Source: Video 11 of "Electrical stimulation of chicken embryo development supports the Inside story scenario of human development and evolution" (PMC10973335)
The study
The author gives brief electric pulses (generally 1 s) through paired electrodes to the head of live chicken embryos at about day 3 (stages HH18-20), then films the head to study how brain vesicle size, head posture and heart activity relate.

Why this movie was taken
It is a long follow-up from the series on stronger pulses, which can also affect the heart; the head is watched as heart activity changes afterwards. One live embryo, single greyscale panel, 4X, against a dark background; no stain or fluorescent marker is described. The matching figure labels brain vesicle, nasal vesicle, eye and mandibular primordium, but the two frames seen carry no labels. Total time 115 min in 81 frames, so about 1.4 min per frame if evenly spaced. No clock or scale bar is seen. The exact voltage and time of the pulse for this embryo are not stated. The black band at the top of the last frame is not explained; it may come from image shifting.

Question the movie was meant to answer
Do the size and orientation of the head change over this period, and if so, when and in which direction?

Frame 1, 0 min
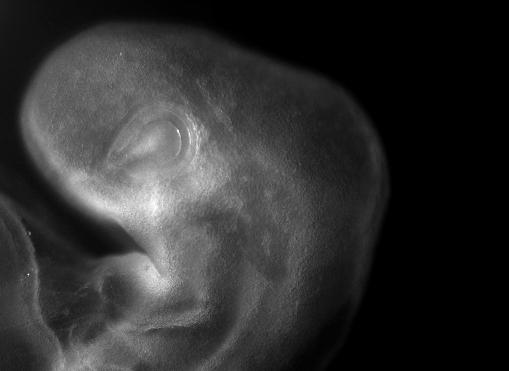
This is the head of a day-3 chicken embryo, where the brain is still a chain of thin-walled neuroepithelial vesicles filled with fluid. In chick embryos generally, fluid pressure in the sealed neural tube keeps these vesicles distended and helps drive their growth, while unequal growth along the neural tube and its links to neck, pharynx and heart bend the head toward the chest. The beating heart fills the vessels of the head, so its output can affect tissue volume and tension. A strong pulse might act on the neuroepithelium, the surrounding tissue or the heart; the follow-up asks whether head size and posture then drift as heart activity changes.

At this moment the vesicles appear well inflated, since the head outline is smooth and convex with no collapsed wall. The head is strongly flexed: the forebrain region around the eye overhangs the mandibular primordium, leaving a narrow, wedge-shaped cleft that closes at the future jaw angle. The eye has a distinct lens within an optic cup, the cup tapering ventrally, probably at its choroid fissure. Contrast is unlabelled, so brighter tissue around the jaw and below the eye probably reflects thicker or more scattering mesenchyme. One frame cannot show heartbeat, nor whether the pulse has already acted; this cleft and outline are the baseline.

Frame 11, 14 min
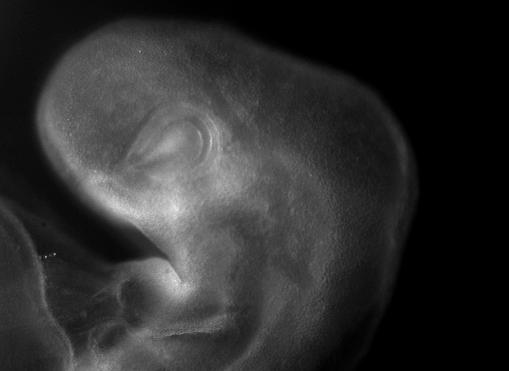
The head is slowly enlarging without visibly changing its bend. Its broad profile, from forebrain front to the far midbrain wall, lengthens by about 3% in a steady drift, with no sudden jump. The forebrain also moves slightly away from the rounded, rimmed structure facing it, probably the heart, but the eye, cleft and jaw angle travel together and the cleft keeps its narrow wedge shape, so this looks like whole-head displacement with expansion rather than unflexing at the neck.

The expansion is quick for cell division alone, so fluid is the likelier source: probably lumen fluid inflating the vesicles, or swelling or blood filling in the mesenchyme and vessels. The eye and the distance from eye to jaw angle grow by a similar proportion, which suggests that the change is not confined to the brain vesicles. The eye's detail softens, so the head may also be shifting in depth, which could account for some apparent growth. The probable heart's margin shifts back and forth between frames, as a beating wall sampled at random phases would; this shows movement, but gives neither rate nor output.

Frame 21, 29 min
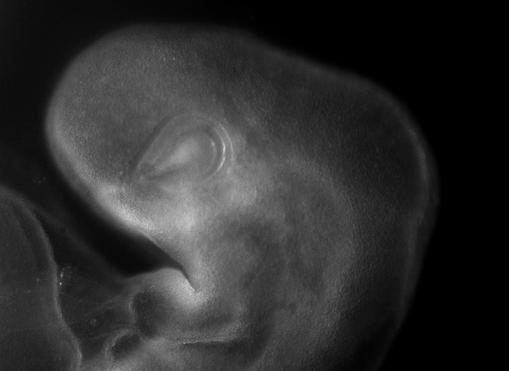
The brain vesicles keep inflating slowly while the head nearly holds its bend. The profile from forebrain to midbrain lengthens by roughly another 3%, and both walls move outward relative to the eye. The wedge of the cleft keeps its angle; the eye and midbrain tip about 1° further toward the chest, too little to count as clear flexion.

The eye-to-jaw distance now stays about constant, so simple magnification or uniform swelling becomes less likely than it was at 14 min. Expansion concentrated around the thin-walled vesicles instead fits fluid gain in the lumen stretching the neuroepithelium, though the frames do not show pressure or fluid directly. A ragged dark patch behind the jaw, probably a blood-filled head vein or plexus, shrinks and loses contrast while the texture of the forebrain stays equally sharp. Vein filling is therefore an unlikely cause of this enlargement, although thicker overlying tissue could also hide the vessel.

The probable heart's margin alternates between bulging and flatter without a lasting trend. That fits a still-beating wall caught at different phases, but the rate and strength of beating cannot be read at this sampling.

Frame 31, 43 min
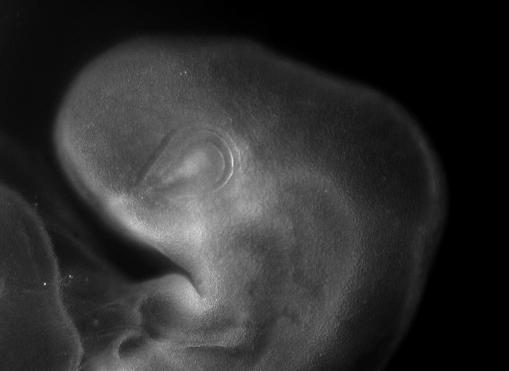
The brain vesicles have stopped inflating, and the head starts to settle toward the jaw. The forebrain-to-midbrain profile, which had been lengthening, peaks at about 36 min and levels off within measurement error. Meanwhile the forebrain roof and eye drift gradually toward the mandibular primordium, faster than the jaw angle moves the same way. The eye-to-jaw distance therefore shortens by about 3-4%, and the cleft narrows slightly, while the eye keeps its axis. A change of magnification is thus unlikely, and this is not a clear rotation of the head either.

The plateau suggests that fluid entering the lumen is now balanced by leakage or by tension in the stretched neuroepithelium. The settling may be an early loss of turgor in the vesicles or mesenchyme, or a slight tightening of the cranial bend; a small tilt of the head could also foreshorten this distance. No wall buckles, so nothing indicates abrupt collapse. The probable heart's margin still changes shape from frame to frame, consistent with continued beating, but a change in its strength cannot be judged.

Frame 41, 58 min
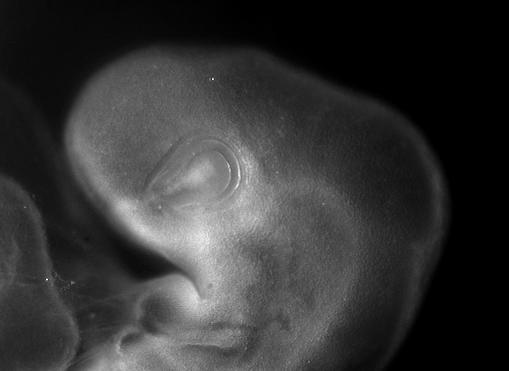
The brain vesicles have passed their plateau and begun to shrink gradually, and the head begins to tip very slightly back from the chest. The long profile shortens by about 1-2%, mainly where the forebrain front retreats from the probable heart. The forebrain roof and eye also keep sinking toward the jaw, ahead of the jaw angle, so the eye-to-jaw distance loses roughly another 5-6% and the cleft narrows. The eye, forebrain and midbrain all turn back by about 2-3°, but the jaw tissue turns with them, so this may be a roll of the whole head rather than unbending at the neck.

Probably the lumen is now losing more fluid than it gains and the stretched neuroepithelium is recoiling, although reduced vascular filling could contribute. Eye detail sharpens, so a small depth shift or tilt may exaggerate the shortening.

A thin-walled sac around the heart, joined to the throat below the mandibular primordium, now domes outward and reaches the forebrain's outline. It is probably the pericardial wall, or else amnion, filling with fluid. The heart margin still changes shape without a trend, giving no measure of output.

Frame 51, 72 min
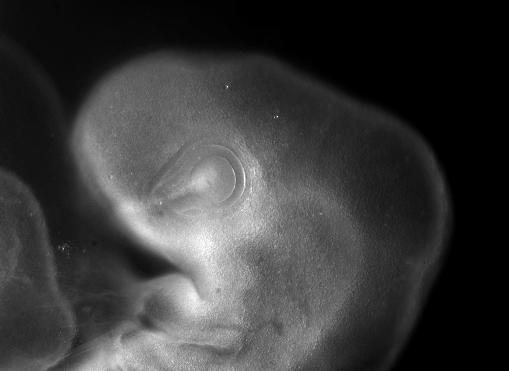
The brain vesicles continue to deflate slowly, and the head goes on settling toward the jaw while tipping slightly further back. The profile from forebrain to midbrain loses about another 1%, and the loss is too small to assign to one vesicle, as the eye keeps nearly the same distance from the front and far walls. The walls stay smooth, which fits slow fluid leakage with elastic recoil of the neuroepithelium, though reduced vascular filling remains possible: the probable vein behind the jaw goes on fading.

The forebrain roof and eye descend together while the jaw angle stays nearly fixed, narrowing the cleft and taking about 3% more off the eye-to-jaw distance. The eye and brain vesicles turn back by another 2-3°, but the jaw tissue turns at least as much, so the cranial bend itself has not clearly changed. The lens margin sharpens as the mandibular folds blur, so a slight head roll could contribute to these effects.

The thin-walled sac around the heart keeps ballooning beside the forebrain, as though fluid is collecting inside it. The heart margin still alternates between frames, so the heart is probably still beating.

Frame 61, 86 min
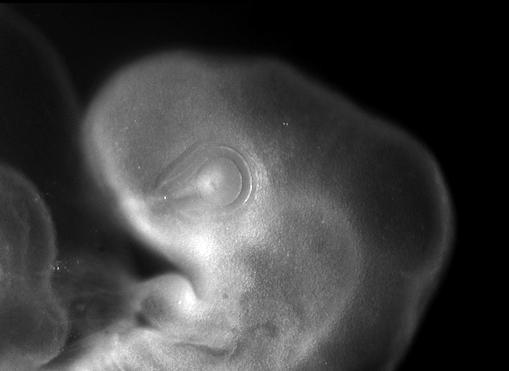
The head now turns faster, starting to unbend from the chest, while the brain vesicles lose at most another 1% of their length. The forebrain front and roof swing away from the probable heart, the midbrain and isthmus move toward the neck, and the ventral tip of the optic cup lifts relative to the lens. The eye turns by about 4°, which an image shift cannot produce, and more than half of this comes after 79 min. Until about 80 min the jaw tissue still turned with the head; then it nearly stops while the head keeps going, so the late part is real unbending. Earlier settling toward the jaw has stopped, with the eye-to-jaw distance nearly constant.

The forebrain, eye and the rounded contour behind the jaw turn by similar amounts, so the head is pivoting nearly as one piece. Less turgid vesicles may be relaxing the cranial bend, or tension along the neck may be changing. The swelling sac around the heart lies against the forebrain's outline, so an outside push is possible. The heart margin still alternates, so the heart has not stopped, but its output cannot be judged.

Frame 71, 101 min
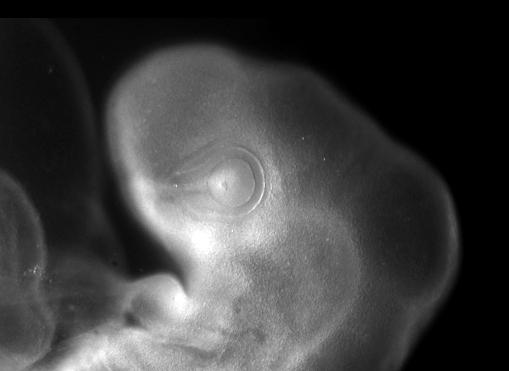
The head is now clearly unbending while the heart falls still. The forebrain lifts away from the heart, the midbrain and isthmus swing down toward the neck, and the cleft above the mandibular primordium opens. The eye turns by roughly 10°, fastest at about 89-95 min and then slowing; forebrain, midbrain and isthmus turn by 8-11°, while the mandibular primordium hardly turns. The head therefore pivots as nearly one piece about the jaw. The frame also shifts, but translation cannot rotate the eye.

Until about 90 min the heart margin jumped back and forth between frames. From about 92 min it recedes smoothly, and changes inside the heart fade by about 100 min. The heart has probably stopped or is beating too weakly to see. Unbending had begun before this, so arrest did not start it, but weakening pumping and falling blood filling could have helped release the flexure.

Along its own axis the head loses little or no more length. The groove in the roof behind the front vesicle, probably between telencephalon and diencephalon, deepens, as a slack neuroepithelium would fold there, though tilt could exaggerate it. A gap opens between the forebrain and the swollen sac around the heart, so a push from the sac is becoming unlikely.

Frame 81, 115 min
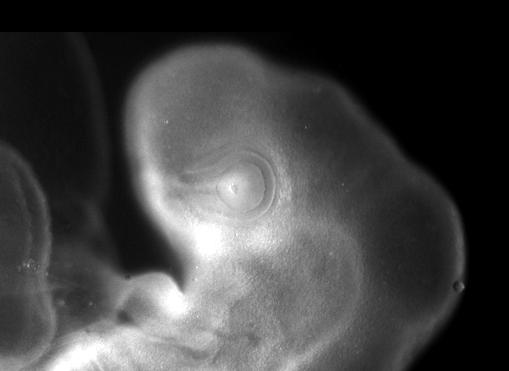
The head keeps unbending, but more slowly, with the heart almost motionless. The eye swings a further 7° or so around the jaw angle at nearly constant distance and itself turns by about 6°, while the mandibular primordium does not turn and the cleft above it opens wider. The horizontal span shortens by about 3%, but the head is turning, and along its own axis there is no consistent further loss, so continued shrinkage of the vesicles is not shown.

The roof now looks scalloped, with two shallow grooves, probably telencephalon-diencephalon and diencephalon-midbrain. Slack neuroepithelium sagging between stiffer boundaries would explain this, though tilt could add to it. The gap between forebrain and the sac around the heart widens, further weakening the idea of a push.

The heart holds one shape until about 111 min, then becomes fuller in a single step at about 112 min and keeps that shape in the last frames; the sac's edge steps outward with it, but the head does not jump. This may be one late beat or a passive refilling. A heart beating as before should have kept changing between frames, so pumping has probably failed or become very weak. Overall, the head enlarged until about 36 min, then shrank, and turned back slowly from about 45 min and strongly after about 82 min; that order fits lost filling releasing flexure without proving it.

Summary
In the day-3 chick head, fluid-filled neuroepithelial vesicles sit above a flexed neck, facing the probable heart. In chick embryos generally, lumen pressure expands the brain (PMC7618324), and blood filling adds to tissue tension. Here the head first enlarged, its long profile growing about 6% by 29-36 min while its bend held within 1-3°. From then to about 86 min it lost roughly half or more of this gain and the eye settled toward the jaw, narrowing the cleft. Head and jaw tissue tipped back together by about 9-13° from about 45 min; after about 82 min the head turned alone, fastest at about 89-95 min, and the cleft opened wide. The probable heart's margin jumped between frames until about 90 min, then fell still by about 100 min, with one outward step at 112 min. A thin-walled sac around it had ballooned from about 50 min, perhaps with pericardial fluid, and a probable vein behind the jaw faded. Failing circulation with loss of filling, or slow fluid loss from the lumen, could explain the shrinkage and the release of flexure. Neither fluid, flow nor pressure was seen directly.

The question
Yes, both change. Head length rises about 6-7% until about 36 min, then falls by roughly 3-5% by 86 min and shows no consistent loss afterwards, so it does not end clearly smaller than it began (compare 0, 36, 86 and 115 min). The larger fall in horizontal span at the end is mostly rotation. Orientation holds or flexes very slightly at first, drifts back from about 45 min, then shifts strongly toward less flexion after about 82 min; the eye has turned about 25° from its most flexed position by the end (36, 86 and 115 min). The movie answers clearly for direction and timing of posture, but only partly for size, because tilt and depth shift affect a flat profile. It does not establish the cause: pulse time is unknown, no control is shown, and the sampling shows whether the heart moves but not its rate or output.

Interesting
First, the heart falls still at about 92-100 min, during the fast phase of unbending, not before it. Weakening circulation may release the flexure, or one failing embryo may do both independently. In a companion movie, a bled embryo also shrinks its brain and tips its head back, by about 45° within 23 min, while in another a quickened heart goes with slight forward flexion. I am confident that heart movement is lost, unsure of the link. Fast imaging of the heartbeat beside the head, with flow restored or stopped without a pulse, would test it.

Second, shrinkage starts about 45 min before the strong unbending, yet little further shrinkage accompanies the turn. Posture may yield only once filling falls below a threshold, or tension at the neck may change separately. I am confident of the order, unsure of the reason. Measuring lumen pressure, or draining and refilling the vesicles without a pulse, would decide.

Third, tissue below the eye and in the mandibular primordium dims while the head enlarges and brightens to the limit of the image by the end, while the background beside the head does not brighten. A simple exposure change is therefore unlikely. Mesenchyme may be thinning and then compacting, or becoming opaque through injury, but focus or tilt could contribute, so my confidence is low. Imaging unpulsed embryos, with cell-death and cell-density stains, would separate these.

